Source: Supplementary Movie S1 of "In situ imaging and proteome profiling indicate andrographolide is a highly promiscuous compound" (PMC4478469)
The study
The authors build chemical probes from andrographolide, a plant compound used in traditional Chinese medicine that can react covalently with cysteines and other nucleophiles, and use them to image its reactions in living mammalian cells and to look for the proteins it binds.

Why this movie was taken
It is the live test of one probe, AP1NP, added at 10 µM to cultured HepG2 cells (human liver cancer line). AP1NP carries a caged naphthylamine dye (AAN), designed to be released and become brighter when the probe reacts with a nucleophile such as glutathione or a protein cysteine. Green is taken to be this dye channel; the released dye is a small molecule, so its position need not mark the reaction site exactly. Single panel. The film covers 0 to 3 h of treatment; the frame interval, scale and imaging mode are not given, and no pre-treatment with the glutathione blocker NEM is mentioned for this movie.

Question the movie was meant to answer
Does the probe's fluorescence in living cells change during treatment, and if so when and where in the cells?

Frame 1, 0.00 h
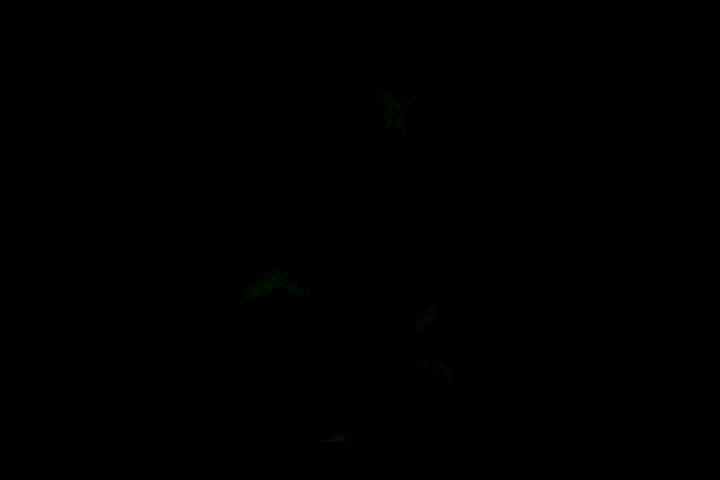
HepG2 cells are liver cancer cells whose glutathione averages about 6 mM in other work [PMC7757364], alongside many proteins with reactive cysteines. Andrographolide carries an electrophilic unsaturated lactone that such thiols can attack, forming a covalent adduct. AP1NP turns that reaction into a signal: it should enter the cell, meet glutathione or a protein cysteine, and let go of its caged naphthylamine dye, AAN, which then fluoresces more strongly. Brightness therefore reports accumulated release, set by probe uptake, thiol supply and reaction rate, minus any dye that leaks out or bleaches. Because free AAN can diffuse and partition into membranes or organelles, it shows where dye collects, not necessarily which target reacted.

At the start of treatment the cells have released little detectable dye. Only a few separate patches emit, all faint, the strongest in the lower-left cell at under a tenth of the display range. Their crescent and wedge shapes would fit cytoplasm pressed beside unlit nuclei, but no nuclear or membrane marker confirms this, and compression blocks hide any organelle pattern. This faint baseline could be native NAD(P)H or flavin fluorescence, weak emission from still-caged probe, or the first dye released. Unlit areas may also contain cells, so cell number cannot be judged yet.

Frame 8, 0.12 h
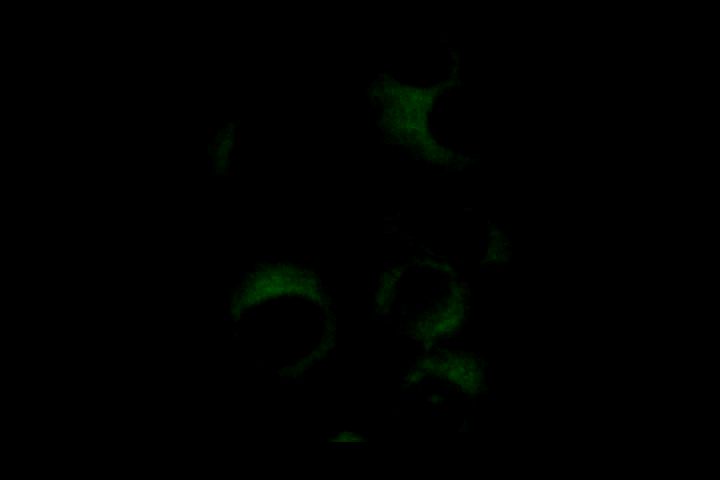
Within about seven minutes the HepG2 cells have taken up AP1NP and begun releasing AAN, most plausibly as abundant cytosolic glutathione, with some protein cysteines, attacks the andrographolide lactone. Every patch lit at the start brightens severalfold in place, and other cells cross the detection limit. Native NAD(P)H or flavin emission should not climb this way, so it cannot explain the rise, though it could still account for the starting baseline. Intact probe accumulating in the cells could contribute to the rise: an andrographolide derivative with a permanently attached dye also lights other cancer cells within five minutes [PMC4818061].

The dye signal appears first in thick cytoplasm, then in thin rims that outline round dark interiors, strengthening the reading of these as nuclei. Rims probably appear later because they hold less cytoplasm, not because they react later. In HeLa cells nuclear glutathione matches cytosolic levels [PMC7757364], and small dyes can pass nuclear pores, so the dark interiors suggest that AAN is held by cytoplasmic membranes or proteins. Nuclear signal is still below the display floor, however, so a weak nuclear share would go unseen. One faint spot within the lowest cell's dark area could be a nucleolus or a cytoplasmic fold. The rise shows no plateau yet.

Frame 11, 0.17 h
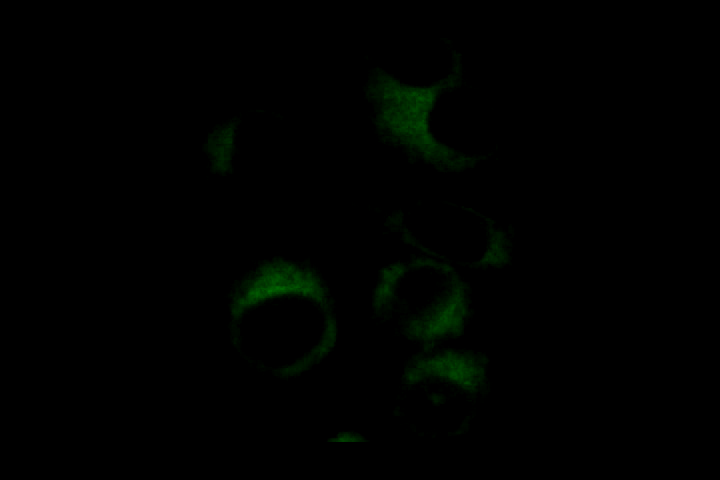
The HepG2 cells keep releasing AAN, and by ten minutes every lit cell is brighter, so neither reactive probe nor available thiols has run out; either, or probe entry, could still set the pace. The signal is unchanged until about 0.15 h and then steps up in all cells together. The movie holds each exposure for about three minutes, so the step is not a reaction pause or burst.

Thin cytoplasm is now crossing the detection limit: the lower-left cell's rim nearly closes into a ring, the cell above the central ring-shaped one gains an oval outline, and the lowest cell shows a faint rim. The dark interiors stay sharply excluded as the cytoplasm brightens, which supports dye retention outside nuclei, perhaps in ER or other membranes. The lowest cell's spot persists in place, so it is a real structure, though its identity remains open.

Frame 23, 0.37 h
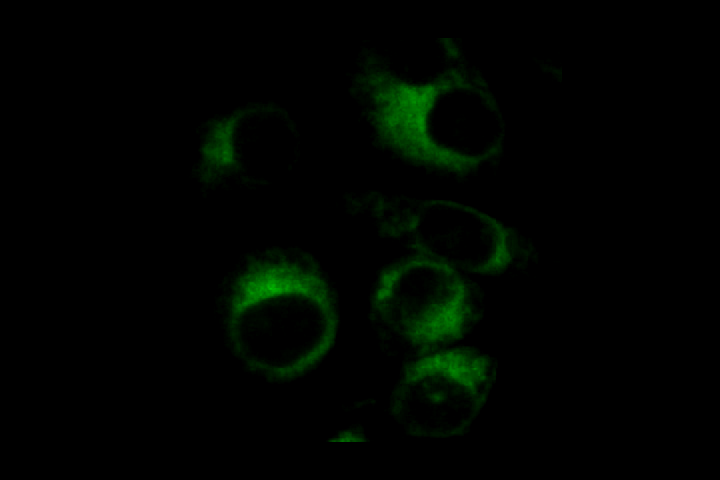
The HepG2 cells go on releasing AAN through 22 minutes, with every lit cell brightening and no plateau, so probe entry and thiol supply still support net release. The cells keep the same order of brightness, which fits a shared reaction read through different cytoplasmic thickness or dye retention. The two dimmest, the upper-left and the oval cell, rise about fourfold while the others rise about two-and-a-half-fold, partly because their thin cytoplasm is only now crossing the detection limit.

The lower-left cell's rim now closes around its dark interior, and the upper-right cell's thin rim nearly does. The oval cell shows grainy cytoplasm beyond both ends of its outline, so that outline is probably the nuclear border rather than the cell edge. In several cells the dye is strongest beside the nucleus and fades outward, as expected for ER-rich perinuclear cytoplasm, or simply for thicker cytoplasm there. Two brighter clumps at the central cell's margin could be dye-collecting vesicles or organelles.

Nuclei remain far darker than cytoplasm despite the longer time for diffusion, favouring cytoplasmic retention. The lowest cell's spot brightens with its cytoplasm, so it accumulates dye too.

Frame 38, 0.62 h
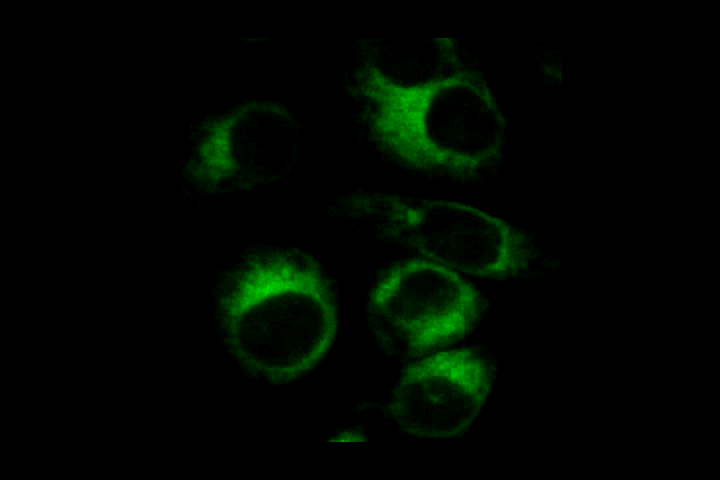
The HepG2 cells are still releasing and retaining AAN fast at 37 minutes. Total signal per cell grows by half to four-fifths in these fifteen minutes, and dye accumulates at about 70% of the pace of the preceding twelve minutes. That is only a mild slowing, so no shortage of probe or glutathione need be invoked.

The oval cell now looks like a spindle, with cytoplasm extending from both ends of a nearly complete nuclear border. A compact bright body appears beside its nucleus around 0.57 h and is clear by 0.62 h. It could be a dye-collecting vesicle or Golgi region, or an organelle moving into focus. In the central cell, the two clumps merge into a continuous band, so they were probably mobile or part of a rearranging organelle network.

The upper-right cell's cytoplasm also curves around a second dark, rounded area, possibly another nucleus, either its own or a neighbour's. Nuclei gain at most a faint haze, so cytoplasmic retention still holds. The lowest cell's spot no longer keeps pace with its cytoplasm, which weakens the earlier idea that the two brighten together.

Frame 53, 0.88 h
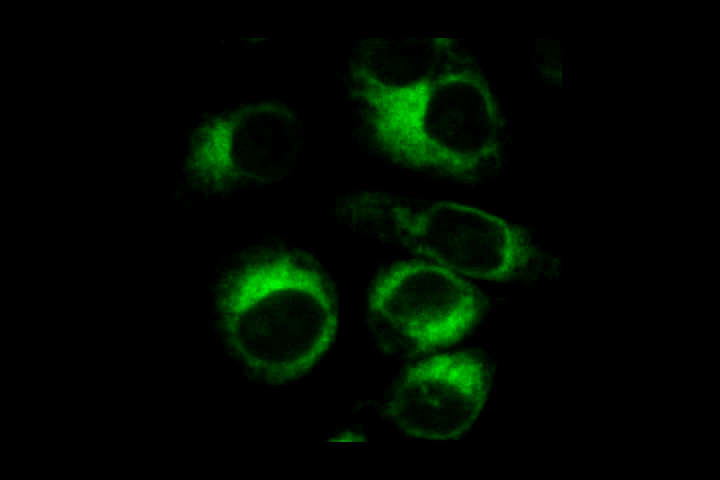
The HepG2 cells keep accumulating AAN through 53 minutes at nearly the pace of the preceding interval: total signal per cell grows by about a third in most cells and by about half in the upper-left and spindle cells. Release still far outpaces leakage and bleaching, and no plateau is in sight. Brightness alone cannot tell whether probe entry or the thiol reaction sets this pace.

The cytoplasm is also rearranging. In the central cell, dye gathers into a brighter crescent along one side of the nucleus, and the nuclear border there sharpens, consistent with organelles shifting around the nucleus or a small change in focus. The spindle cell's compact body loosens into a broader patch by 0.67 h, settles closer against the nucleus by about 0.78 h, then opens into a branched patch, so it was probably an organelle cluster rather than a stable dye-filled vesicle.

Nuclei now carry a measurable haze, but at only about 5 to 13% of adjacent cytoplasm, so retention outside them persists; some of that haze may be out-of-focus cytoplasm. In the lowest cell, a fleck between the spot and the perinuclear cytoplasm sharpens from about 0.67 h, which slightly favours a cytoplasmic fold or nuclear-envelope invagination over a nucleolus.

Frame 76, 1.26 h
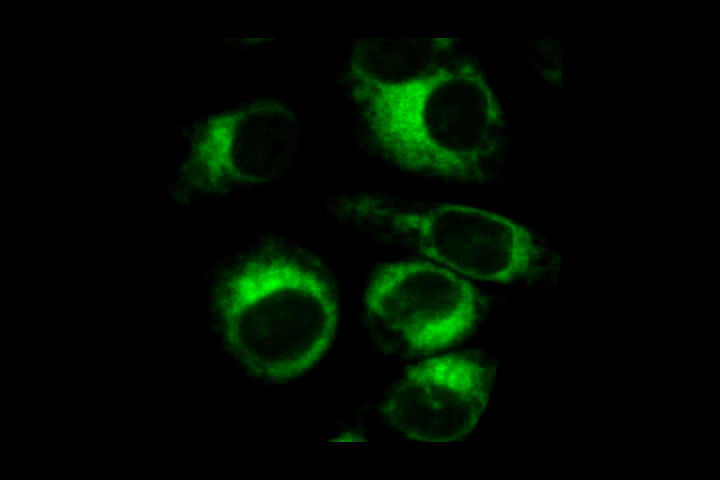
The HepG2 cells are still gaining AAN signal, but the fast phase of accumulation is over: per cell, total signal rises by 11 to 29% between 0.88 and 1.26 h, and the whole field gains dye at less than half its earlier pace. The slowing could mean that less intact probe is left, that fewer thiols are available, or that leakage and bleaching take a larger share of continuing release; brightness alone cannot choose. The upper-left and spindle cells gain most, so the slowing is not equal across cells.

The dye-bearing cytoplasm also moves. The spindle cell's nucleus drifts away from its long tail, its tail-side border becomes clearer, and the patch beside it draws into a narrower strand, as if the cell were shifting or elongating. The upper-left cell extends faint cytoplasm away from its nucleus, continuous with the cell body by about 1.05 h. In the upper-right cell, dye thickens along the nucleus's far side while the cytoplasm below it gains nothing, probably organelle redistribution or a slight focus shift.

Nuclei stay dark and no cell shows obvious blebbing or collapse, so the cells retain dye while remaining structurally intact. The lowest cell's flecks persist, still unidentified.

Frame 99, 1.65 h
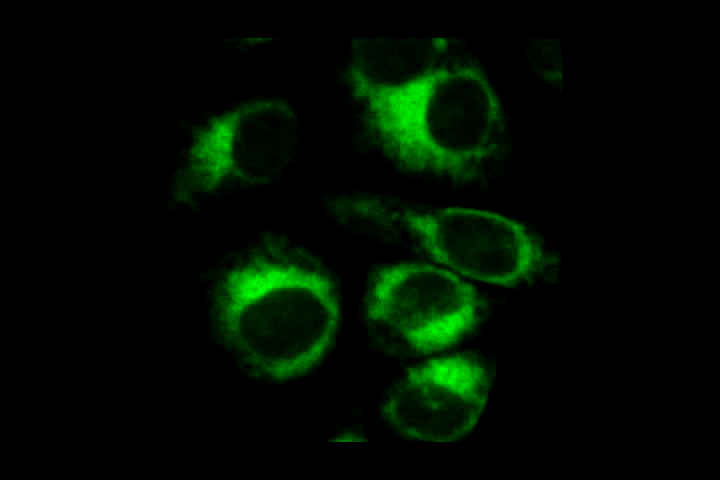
The HepG2 cells keep making a net gain in AAN signal at almost the same reduced pace, about 14% over these 23 minutes. The gain is largest in the upper-left, spindle and lowest cells, at 16 to 19%, and smaller in the central, lower-left and upper-right ones, at 11 to 13%, so release still exceeds leakage and bleaching everywhere. The two cells that started dimmest are still catching up, as expected if they take up or release probe more slowly. Local packing of dye-bearing organelles could also raise some peaks without new reaction.

Redistribution continues. In the central cell, the crescent compacts from about 1.45 h into a straighter, denser band, while faint signal spreads over the adjoining side of the nucleus, probably cytoplasm above or below it rather than dye entering. The lower-left cell's dye extends along one face of its nucleus as part of the opposite rim thins slightly. The spindle cell's nucleus shifts a little farther from the tail; cytoplasm thickens into a wedge behind it, and the tail's connection dims, consistent with elongation or part of the tail leaving focus.

Most of each nucleus stays dark, and the cells show no obvious blebbing or collapse.

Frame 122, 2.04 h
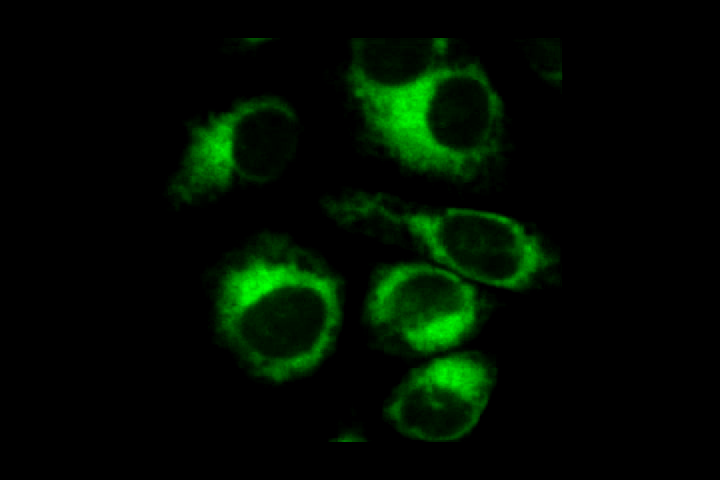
Most HepG2 cells now approach a steady AAN level: between 1.65 and 2.04 h the lower-left, upper-right, central and lowest cells gain 0 to 6%, and their brightest perinuclear cytoplasm no longer rises clearly. The upper-left and spindle cells have not levelled off, gaining a further 18% and 11%. Dye release probably now roughly matches leakage and bleaching in the early-filling cells, or little reactive probe remains; but two cells still gaining in the same medium suggests that reactive probe has not run out everywhere, unless spreading or a focus shift raises their signal. A plateau alone cannot show whether thiols are depleted.

The dye-bearing cytoplasm keeps remodelling gradually. The spindle cell's tail brightens and resolves into fine, branching strands that rejoin the wedge behind the nucleus, resembling ER or mitochondrial tubules, so the earlier dimming was probably thinning or focus rather than loss of the connection. Its opposite end also thickens. In the lower-left cell, the rim facing the central cell broadens, and the upper-left cell's perinuclear rim strengthens as its cytoplasm spreads outward. The lowest cell's outline narrows slightly on one side, suggesting a small shift or shape change.

Nuclei remain mostly dark, so retention outside them persists for two hours, without obvious blebbing or collapse.

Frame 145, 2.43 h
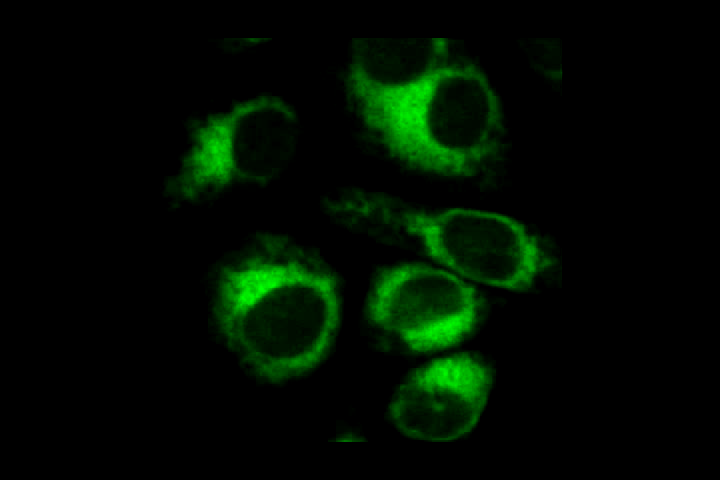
The HepG2 cells reach an AAN plateau: between 2.04 and 2.43 h no cell's total signal changes by more than about 2%, and the upper-left and spindle cells have now stopped their faster climb. The brightest cytoplasm dims slightly in the lower-left cell and barely if at all in the central one. Leakage or bleaching may just exceed release there, although organelles spreading out or a small focus drift could cause the same dimming.

Slow organelle remodelling continues. The spindle cell's tail breaks into more separate-looking strands and loses about 5% of its signal, while the wedge behind the nucleus keeps its brightness and narrows against the nuclear border, so organelles there are probably rearranging rather than thinning out. In the central cell, the dense band narrows and forms a straighter edge against the nucleus. The lowest cell loses the small bulge on one side and rounds slightly, a minor shape change.

Its nuclear-region spot persists, still unidentified. Nuclei stay mostly dark, supporting AAN binding or partitioning in cytoplasm, yet the haze over several of them still creeps up while the cells' totals hold steady, so slow entry into the nucleus, or more signal from above and below it, cannot be excluded. No cell blebs or collapses.

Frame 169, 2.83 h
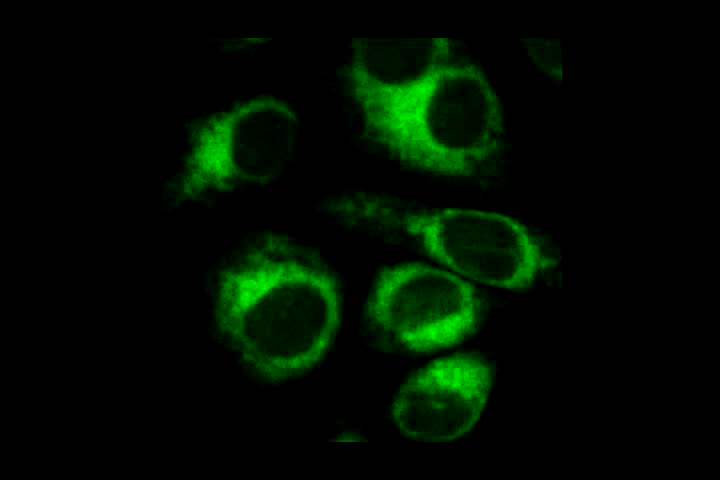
The HepG2 cells keep AAN near its plateau through 2.83 h: total signal over the field is unchanged. The balance differs between cells. The lower-left cell's brightest cytoplasm dims by a further 7% and its total falls by about 3%, while the upper-left, spindle and upper-right cells still edge up by 2 to 4%. Field-wide leakage or bleaching is therefore unlikely; local redistribution, a focus change or a little dye loss in the early-filling cells fits better. Release and loss may be balanced, or most of the dye may be stably retained with little new release; the movie cannot separate these.

Dye-bearing cytoplasm still shifts slowly. In the lower-left cell, the dense perinuclear slab loosens into a narrower wedge against the nucleus, with brighter, grainier cytoplasm outside it, probably organelles dispersing or a slight focus change. The spindle cell's tail keeps its overall brightness and its connection to the wedge, though its strands look less distinct, while its nuclear border stays sharp.

Nuclei remain mostly dark and the lowest cell's spot persists. No cell shows obvious blebbing or collapse, although that alone does not establish that the cells are unharmed.

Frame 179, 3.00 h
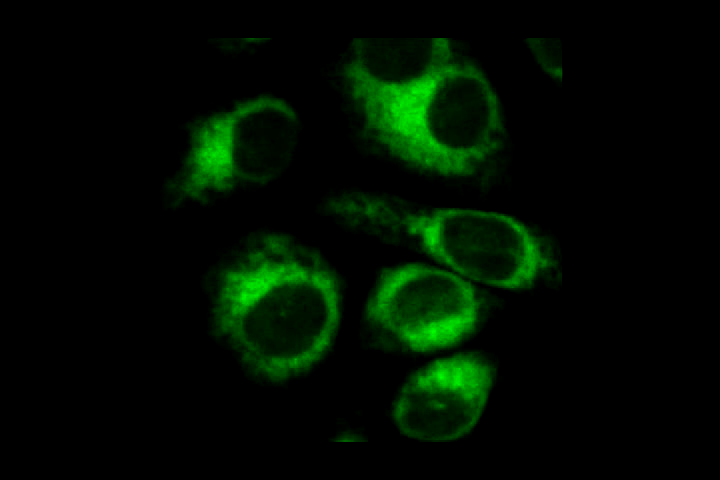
The HepG2 cells end three hours of treatment with AAN close to its plateau: total signal over the field rises by only about 2% from 2.83 to 3.00 h, with the upper-left and spindle cells up 6% and the brightest lower-left cytoplasm down about 5%. Across the field, roughly three-quarters of the final signal had accumulated within the first hour, more than four-fifths in the lower-left and lowest cells but only a little over half in the upper-left and spindle cells. The cells then kept the dye in cytoplasm around largely dark nuclei, probably bound to or partitioned into membranes or proteins. Fast attack by glutathione and protein cysteines fits this course, but without an NEM comparison the movie alone cannot prove thiol dependence or separate release from uptake.

Organelles still shift slightly. The central cell's dense band softens along its nuclear edge, and the spindle cell's tail brightens, with faint strands linking it to its wedge. The lowest cell's spot persists while the fleck beside it fades, and a much fainter speck sharpens in the lower-left nuclear area in the last few minutes; none is identified. No cell visibly blebs or collapses.

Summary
HepG2 cells take up AP1NP, and thiols such as glutathione or protein cysteines probably attack its andrographolide lactone, releasing AAN. Brightness reflects uptake, release, retention and loss together. At 0.00 h the cells emit almost nothing. By 0.12 h thick cytoplasm brightens severalfold, and by 0.37 h rims surround dark, presumed nuclei. Accumulation stays fast until about 0.88 h, then falls to less than half that pace. About 73% of the field's final signal is present by 1 h, about 80% by 1.26 h, about 90% by 1.65 h, and a plateau follows from about 2.04 h.

Cells differ: the lower-left, central and lowest cells reach half their maximum by about 0.6 h and level off first, while the dim upper-left and spindle cells need about 0.9 h and gain until about 2.04 h, edging up again at the end. After 2.04 h the lower-left cell's brightest cytoplasm dims by more than a tenth; display saturation is negligible, so it does not create the plateau. Nuclei slowly gain haze, reaching about 7 to 20% of nearby cytoplasm in those measured, so I infer that cytoplasmic membranes or proteins retain most of the dye. Meanwhile the cytoplasm remodels: the upper-left cell spreads and the spindle cell's nucleus shifts away from its tail. No cell visibly blebs or collapses.

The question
Yes, the fluorescence changes: it rises strongly in every followed cell. The frames from 0.00 to 0.88 h show the onset and steep rise; 0.88 to 2.04 h show slowing; 2.04 to 3.00 h show a near-plateau. The signal lies in cytoplasm, strongest beside nuclei that stay much darker. The movie therefore answers when and where clearly at the level of cytoplasm versus nucleus, but only partly at the level of organelles, which carry no marker. It does not show why: without NEM, a non-reactive probe or an untreated control, thiol-dependent release cannot be separated from probe uptake. An andrographolide derivative with a permanently attached dye also lights cells within five minutes and keeps brightening [PMC4818061], so uptake alone could give an early rise. Nor does dye position identify the reacting targets.

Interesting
First, dye forms thin nuclear borders and dense, one-sided perinuclear cytoplasm (0.37 to 3.00 h). ER continuous with the nuclear envelope could collect AAN, with mitochondria or Golgi contributing. Missing nuclear thiol is an unlikely reason for the dark nuclei, because in HeLa cells nuclear and cytosolic glutathione are equal [PMC7757364], and the dye-bearing derivative did reach nuclei in other cells [PMC4818061]. Confidence in cytoplasmic retention is fairly high, in ER low to moderate. Co-imaging organelle markers, and adding free AAN alone, would separate dye partitioning from local reaction.

Second, the lowest cell keeps a bright spot within its nuclear area from 0.12 h onward. A nuclear-envelope invagination or overlying cytoplasmic fold seems likelier than a nucleolus, but confidence is low. Optical sections with lamin and nucleolar markers would decide.

Third, the spindle cell's nucleus moves about a fifth of its own length away from its tail between 0.88 and 2.04 h, while neighbouring nuclei do not shift with it, and its strands rearrange. This could be ordinary migration or elongation, or a response to an electrophile that may modify cytoskeletal proteins. The movement is fairly certain, a drug effect very uncertain. Vehicle-treated cells and a non-electrophilic analogue, imaged with actin and tubulin labels, would test it.

